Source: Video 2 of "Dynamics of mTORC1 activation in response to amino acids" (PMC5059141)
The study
The authors use live imaging and biochemistry in cultured human cells to ask where and when the nutrient-sensing kinase complex mTORC1 responds to amino acids.

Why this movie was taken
It compares three treatments of starved HAP-1 cells (a near-haploid human line) whose own RAPTOR gene is tagged with GFP. RAPTOR is a subunit of mTORC1; the single grey channel is RAPTOR-GFP. Cells were starved of amino acids and growth factors for 55 min in the incubator, then filmed for about 5 min more of starvation before fresh medium was flushed in on the stage. Left ("control"): starvation medium again. Middle ("aa's"): starvation medium plus amino acids. Right ("aa's+conc"): amino acids plus 2 µM concanamycin A, a vacuolar ATPase inhibitor, also present for the last 10 min of starvation. Widefield microscopy; one image every 10 s; the printed clock runs from 0 to 37 min. Scale bar 10 µm.

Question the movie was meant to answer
Does the distribution of RAPTOR-GFP in the cells change after the medium is replaced, when, and does this differ between the three treatments?

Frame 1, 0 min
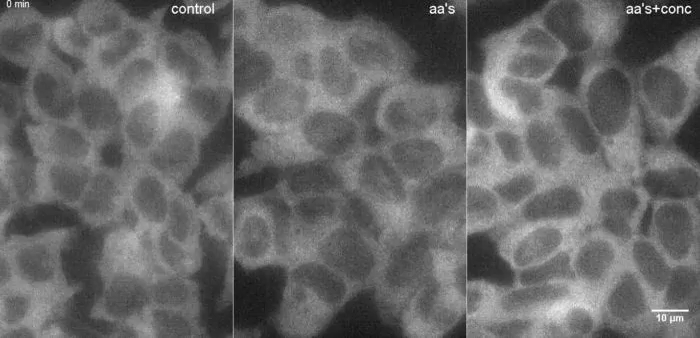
These HAP-1 cells are starved of amino acids, and their mTORC1 appears to be mostly dispersed through the cytosol. RAPTOR, the subunit that recognises substrates and docks the complex, carries GFP at its own locus, so the signal follows RAPTOR at near-native levels. It reports location, not kinase activity. In all three groups RAPTOR-GFP fills the cytoplasm as a fairly even haze, nuclei are dimmer, and no clear puncta stand out. The brighter patches where cells crowd together are broad and smooth, probably thicker cytoplasm in widefield rather than organelle recruitment, and out-of-focus haze could hide a small bound pool.

In other work, amino acids switch the Rag GTPases on the lysosomal surface into the state that binds RAPTOR. This brings mTORC1 to Rheb, its activator, which depends on growth factor signalling. Ragulator anchors the Rags, and the vacuolar ATPase, which acidifies the lysosome, has been implicated in amino acid sensing.

The coming medium change asks whether amino acids alone, with growth factors still absent, draw RAPTOR onto lysosomes, how fast and for how long, and whether this needs the ATPase. Concanamycin-treated cells should already have had several minutes of drug, yet their RAPTOR is also diffuse, so all groups start from a similar state.

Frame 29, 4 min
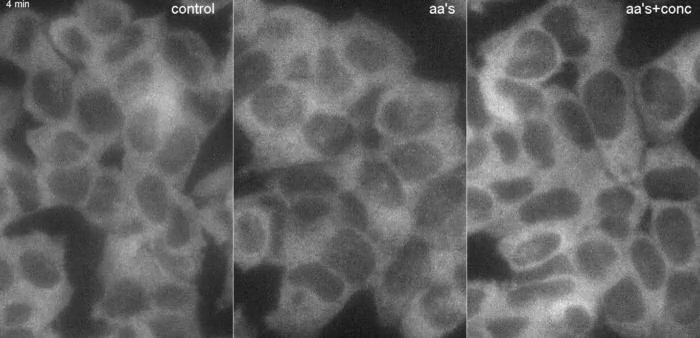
RAPTOR stays cytosolic through these last minutes of starvation, as expected if the Rags remain in the state that binds it poorly. In all three groups RAPTOR-GFP still fills the cytoplasm as an even haze around dimmer nuclei, and no puncta appear and persist. By the stated schedule the medium has not yet been replaced, so this is a steady baseline. Imaging and time on the stage have not by themselves driven visible clustering, and any later puncta can be judged against it.

Concanamycin-treated cells look equally diffuse, so blocking the vacuolar ATPase without amino acids does not visibly recruit RAPTOR over this period.

The cells remain motile: in the control, a cell bordering the gap draws back its pointed edge and the gap opens wider. The bright patch in the crowded control cells fades gradually without breaking into spots, which fits shifting cell thickness or focus, perhaps with some bleaching, better than RAPTOR leaving an organelle.

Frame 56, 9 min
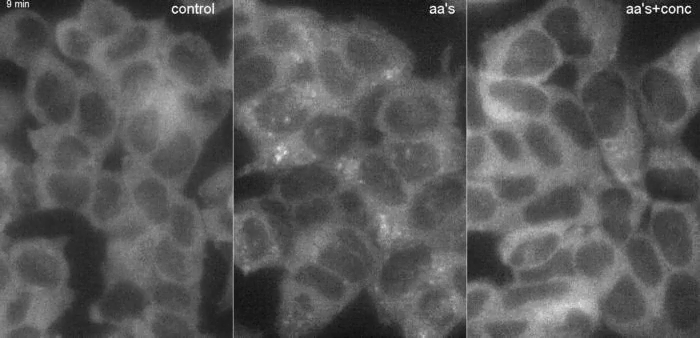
Amino acids are drawing mTORC1 out of the cytosol onto discrete structures, almost certainly lysosomes: no lysosomal marker is shown here, but in a companion recording of the same line similar puncta overlap mRFP-LAMP2. In the amino acid group, RAPTOR-GFP is still diffuse just after 6 min. Faint grains first show at about 6.5 min, some 1.5 min after the medium change, then brighten steadily and group into clusters beside nuclei by 9 min. Spots over nuclei are probably lysosomes above or below them, superimposed in widefield. This speed fits existing RAPTOR docking onto Rags newly able to bind it rather than new synthesis, and added growth factors are evidently not required. The haze remains, so only part of the pool is bound; its dimming is largely shared with control cells, as expected of bleaching.

Control RAPTOR stays diffuse, so flushing alone is not the trigger. With concanamycin, RAPTOR remains largely cytosolic, with faint graininess in a few cells and no gain across the field over its starved state. Vacuolar ATPase activity therefore seems to be needed for rapid, strong recruitment, though whether through direct signalling to the Rags or through lysosomal acidity cannot be told here.

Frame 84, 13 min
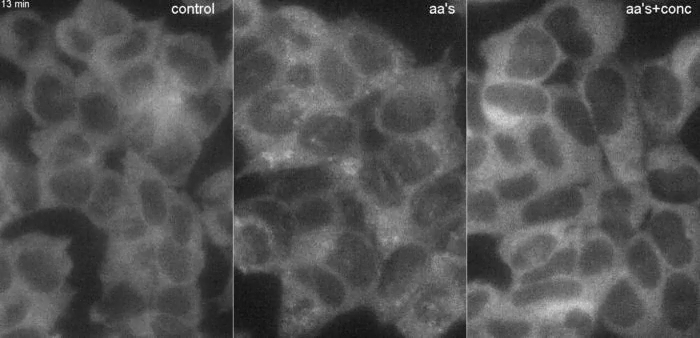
RAPTOR's stay on the presumed lysosomes is proving transient, with mTORC1 apparently returning to the cytosol although no further medium change is scheduled. In the amino acid group, RAPTOR-GFP puncta go on strengthening after 9 min, hold near their peak from about 9.5 to 12 min and are strongest near 11 min, about 6 min after the scheduled flush. They then fade quickly, and before 14 min their overall contrast has fallen by about half. Bleaching should dim spots and haze alike, yet the spots lose contrast against a persisting haze, and nuclear edges stay about as sharp, so focus drift is unlikely to explain it.

Release is uneven between cells: a large cluster between some cells has nearly gone, while a compact one between others keeps almost its peak contrast. Attachment is thus probably dynamic, with release now outpacing docking in many cells. The Rags may be partly switching back, or mTORC1 may leave once activated, through feedback from its own activity. Location alone cannot say whether signalling has stopped.

Control RAPTOR remains diffuse. With concanamycin, the faint graininess never builds into bright clusters, so the drug appears to block this recruitment rather than merely delay it by a few minutes.

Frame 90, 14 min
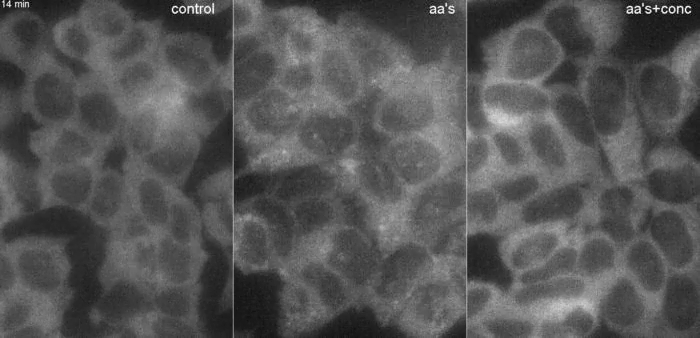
MTORC1's retreat from the presumed lysosomes is slowing, leaving some cells with a clearly bound pool while others have released most of theirs. In the amino acid group, RAPTOR-GFP still marks a compact cluster between neighbouring cells at nearly its peak contrast, and fine spots remain beside and over several nuclei. Elsewhere the large clusters have spread into haze. Across the field, spot contrast is a little under half its peak and has changed little since 13 min. Small spots sharpen and blur from one image to the next, as expected of organelles moving through the focal plane. The bound pool probably persists because some Rags still hold RAPTOR while release offsets new docking, and the balance seems to differ between cells.

The sudden brightening of several cells at 14 min is not fresh recruitment or synthesis: almost all of it appears within one 10 s step, it is smooth, and it lifts the cell-free background as much as the cells, so stray or out-of-focus light is likelier.

RAPTOR remains diffuse in control cells and almost entirely diffuse with concanamycin, with no delayed response so far.

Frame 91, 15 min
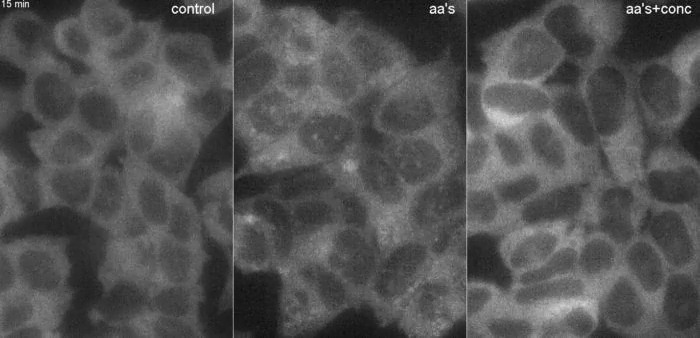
MTORC1 on the presumed lysosomes shows no net docking or release over these 10 s, which is too short for the slow change now under way. In the amino acid group, RAPTOR-GFP still marks the compact cluster between neighbouring cells and fine spots over and beside several nuclei. A few spots look sharper and others fainter; at this speed, lysosomes moving through the focal plane explain it better than a second wave of recruitment. Binding and release may be close to balance, with overall spot contrast a little under half its peak.

The smooth brightening of cells at 14 min has reversed, and the cell-free background beside them has darkened too. This supports stray or out-of-focus light and argues against any change in the amount of RAPTOR.

Control RAPTOR stays diffuse. With concanamycin it also remains cytosolic around dark nuclei, and the broad bright patch beside one nucleus has not resolved into puncta, so there is still no delayed response about 10 min after the scheduled flush.

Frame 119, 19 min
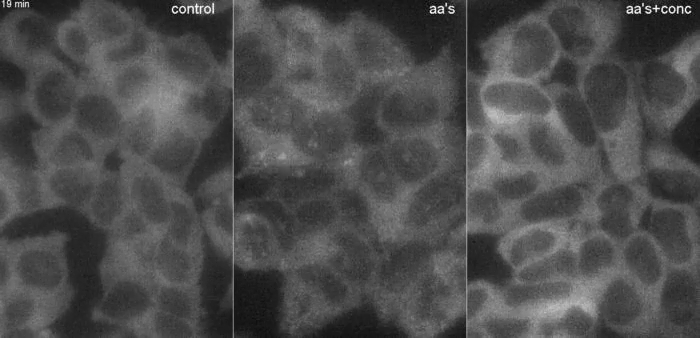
The amino acid-fed cells hold a reduced pool of mTORC1 on the presumed lysosomes, with overall RAPTOR-GFP spot contrast steady at about 40% of its peak, but individual cells differ widely. In one cell beside a dark gap, the scattered bright spots become one compact spot that regains most of its peak contrast at about 17-19 min. No other region brightens with it, so lysosomes gathering into one spot, or coming into focus, are likelier than a second wave of docking. The compact cluster between neighbouring cells blurs away from about 16 min and is distinct again at 19 min, while spots over nuclei come and go. Such reversals suggest lysosomes or the focal plane shifting rather than rounds of docking.

With amino acids presumably still present, this reduced level suggests adaptation: probably fewer Rags in the RAPTOR-binding state, or bound mTORC1 leaving faster, with docking roughly matching release.

RAPTOR remains diffuse in control and concanamycin-treated cells about 14 min after the scheduled flush, making a simple delay by the drug still less likely.

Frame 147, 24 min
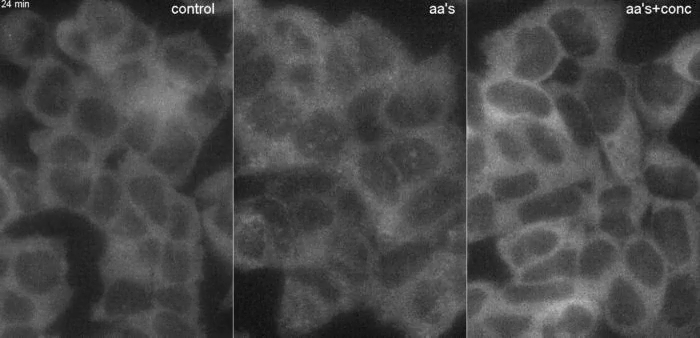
One of the last strongly loaded sites loses its RAPTOR in this interval, leaving the amino acid-fed cells with a sparser pool of mTORC1 on the presumed lysosomes. In the cell whose RAPTOR-GFP spot was bright at 17-19 min, that spot dims from about 20 min and has merged into the haze by 21-22 min. Late release is the simplest reading, although the lysosomes may have left focus. The compact cluster between neighbouring cells is clear at 21-22 min and soft by 24 min, while a few fine spots over two nuclei remain clear. In one small bright cell, separate spots around the nucleus give way by about 23 min to a smoother cap on one side, which could be clustered lysosomes or simply thicker cytoplasm. Overall spot contrast falls slightly, to about 30% of its peak, so slow release probably continues; nothing suggests a second wave.

Control RAPTOR stays diffuse while the cells shift slightly along the gap. With concanamycin it also remains cytosolic, about 19 min after the scheduled flush. One elongated cell there contains a small round area lacking RAPTOR, possibly a vacuole. A similar one was there before the flush, so amino acids did not cause it, and no bright rim suggests recruitment to its membrane.

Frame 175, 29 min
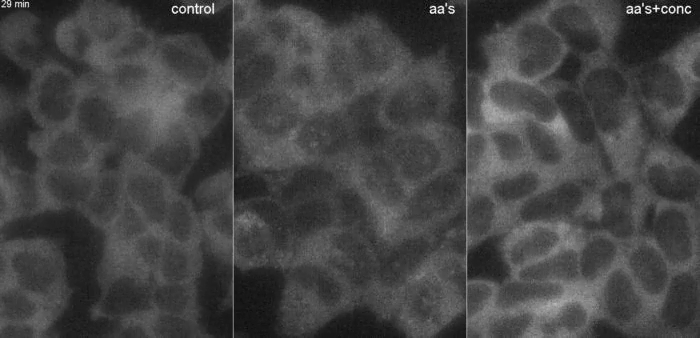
The amino acid-fed cells still hold a sparse pool of mTORC1 on the presumed lysosomes, with no secure net change since 24 min, so the slow release seems to be levelling off. RAPTOR-GFP forms a compact bright spot between neighbouring cells at about 25-26 min, which then blurs away. Spots over one nucleus come and go and are distinct at 29 min. A compact patch shows beside another nucleus from about 26.5 min, brightest near 27 min, and the cap beside the nucleus of the small bright cell persists throughout. These reversals at single sites fit lysosomes moving through the focal plane better than repeated docking. Docking and release are probably near balance, about 24 min after the scheduled flush, at a level far below the early peak.

Control RAPTOR stays diffuse. With concanamycin it also remains cytosolic, and bright areas between nuclei are smooth, as expected of thicker cytoplasm. The vacuole-like round area there becomes smaller and fainter after about 25 min, and a dark spot is still visible close to the nucleus at 28-29 min. RAPTOR never collects at its edge.

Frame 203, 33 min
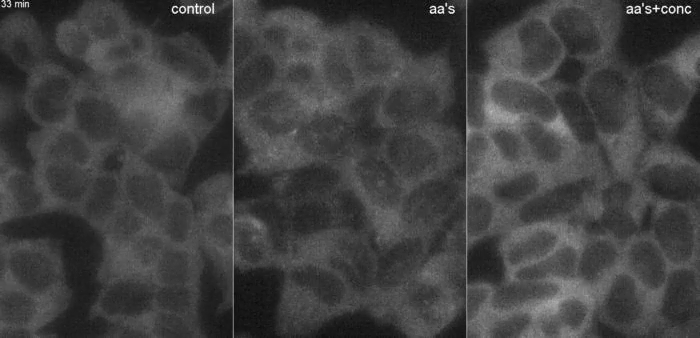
The amino acid-fed cells still hold only a sparse pool of mTORC1 on the presumed lysosomes, with no secure net gain or loss over these four minutes. RAPTOR-GFP persists beside the nucleus of the same bright cell, at times as a short curved band. The compact spot between neighbouring cells blurs into a smooth patch after 29 min, while a few grains sharpen over another nucleus by 32-33 min and a short bright streak shows beside a different one. Nuclear outlines are crisp at 33 min, yet no large clusters reappear, so defocus alone cannot explain the low level. About 28 min after the scheduled flush, adaptation is holding, probably with docking and release still near balance.

Control RAPTOR stays diffuse as a small dark gap, probably a space between cells, becomes clearer. With concanamycin RAPTOR also remains cytosolic; one sharp dot and one streak at 30 min appear only momentarily, too briefly for recruitment.

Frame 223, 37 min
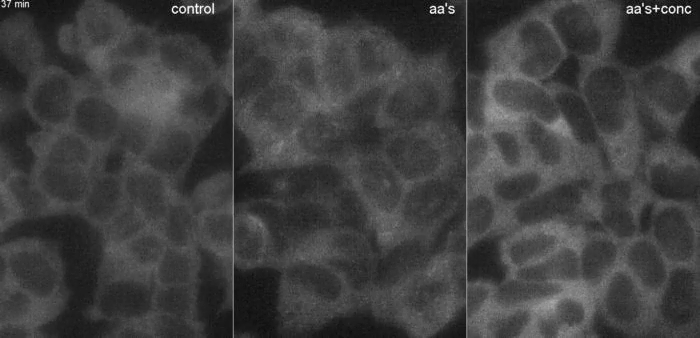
The amino acid-fed cells end the movie with a sparse pool of mTORC1 still on the presumed lysosomes, with no general second wave. The RAPTOR-GFP cap beside the nucleus of the same bright cell is grainy at 34-36 min and a short curved band at 37 min. A few spots sharpen over another nucleus at about 34-35 min and then soften. In a dim neighbouring cell, a compact patch stands out from about 34 min, is clearest near 35.5 min and remains visible, though softer, at 37 min. Next to it, a weaker patch about 2 µm wide appears from about 36 min in the cell that lost its bright spot near 21 min. These late, local patches could be lysosomes gathering or drifting into focus, or slight re-docking; the movie ends too soon to tell.

Control RAPTOR stays diffuse, and with concanamycin it remains cytosolic around smooth nuclei about 32 min after the scheduled flush, so no delayed response came within the filmed period.

Overall, amino acids recruited RAPTOR within minutes, mostly transiently, and the vacuolar ATPase inhibitor prevented it. The low late level probably reflects fewer RAPTOR-binding Rags or faster release of bound mTORC1; location alone cannot distinguish these or show whether the kinase remains active.

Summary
MTORC1 is thought to sense amino acids by moving from the cytosol to lysosomes, where Rag GTPases capture it through RAPTOR. In starved cells, RAPTOR-GFP was diffuse around dimmer nuclei in all three groups from 0 to 4 min. After the flush at about 5 min, cells given amino acids recruited RAPTOR to puncta, probably lysosomes: faint at about 6.5 min, half-developed near 8 min and strongest at about 10-11.5 min, without added growth factors. Much of the pool remained cytosolic. RAPTOR then left many of these sites. Overall spot contrast fell by about half between 12 and 14 min, held near 40% of its peak to 19 min, and levelled off at roughly 25-30% from 24 min, apart from a brief rise near 30 min mainly in one cell. Cells differed: some clusters had gone by 14 min, one stayed strong until about 20 min, and others came and went with focus. Docking was therefore probably reversible, with fewer RAPTOR-binding Rags or faster release later on. Control RAPTOR stayed diffuse. With concanamycin, faint graininess in a few cells never built into clusters, so strong recruitment probably requires vacuolar ATPase activity, in line with other work (PMC10212514). None of this reports kinase activity.

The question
Yes: RAPTOR-GFP redistributes after the medium change, but strongly only with amino acids alone. Puncta appear about 1.5 min after the flush, peak about 5-6.5 min after it, and decline most steeply at 12-14 min, leaving a weak pool. The images from 6 to 12 min show onset and peak; those at 13, 15, 29 and 37 min show decline and persistence against the diffuse state at 0 min. Control and concanamycin-treated cells gain no lasting clusters by 37 min. The movie answers clearly on timing and treatment difference, but only partly on place and residual level: it has no lysosomal marker, focus varies, signal dims, and each treatment has one field. Companion recordings of the same line help: similar puncta overlap mRFP-LAMP2, and the rise and partial fall recur in other fields given amino acids.

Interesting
1. RAPTOR disperses while amino acids are presumably still present. This suggests adaptation, perhaps feedback from active mTORC1 or Rags switching back. The decline is fairly certain; the cause is not, and one biochemical study found Rag GTP loading unchanged by amino acid withdrawal (PMC3908400), so the switch may not be simple nucleotide exchange. Adding a kinase inhibitor such as Torin 1 would test feedback, and parallel S6K phosphorylation blots would show whether signalling also falls.

2. Release differs between cells. One large cluster is gone by 14 min, while another cell's spots condense into one bright spot at 17-19 min that fades by 21-22 min; a weaker patch appears there at 36-37 min. This could reflect lysosomes gathering, differing nutrient state, or simply focus. I am fairly sure of the differences and unsure of their meaning. Confocal stacks with LAMP1 labelling, quantified per cell, would test it.

3. The faint graininess with concanamycin could mean a little recruitment escapes the block, or be noise or granular cytoplasm. Across the field, spot contrast shows no clear rise after the flush, so I doubt it is recruitment. A concanamycin dose series with a lysosomal marker, including drug-treated cells without amino acids, would tell these apart.

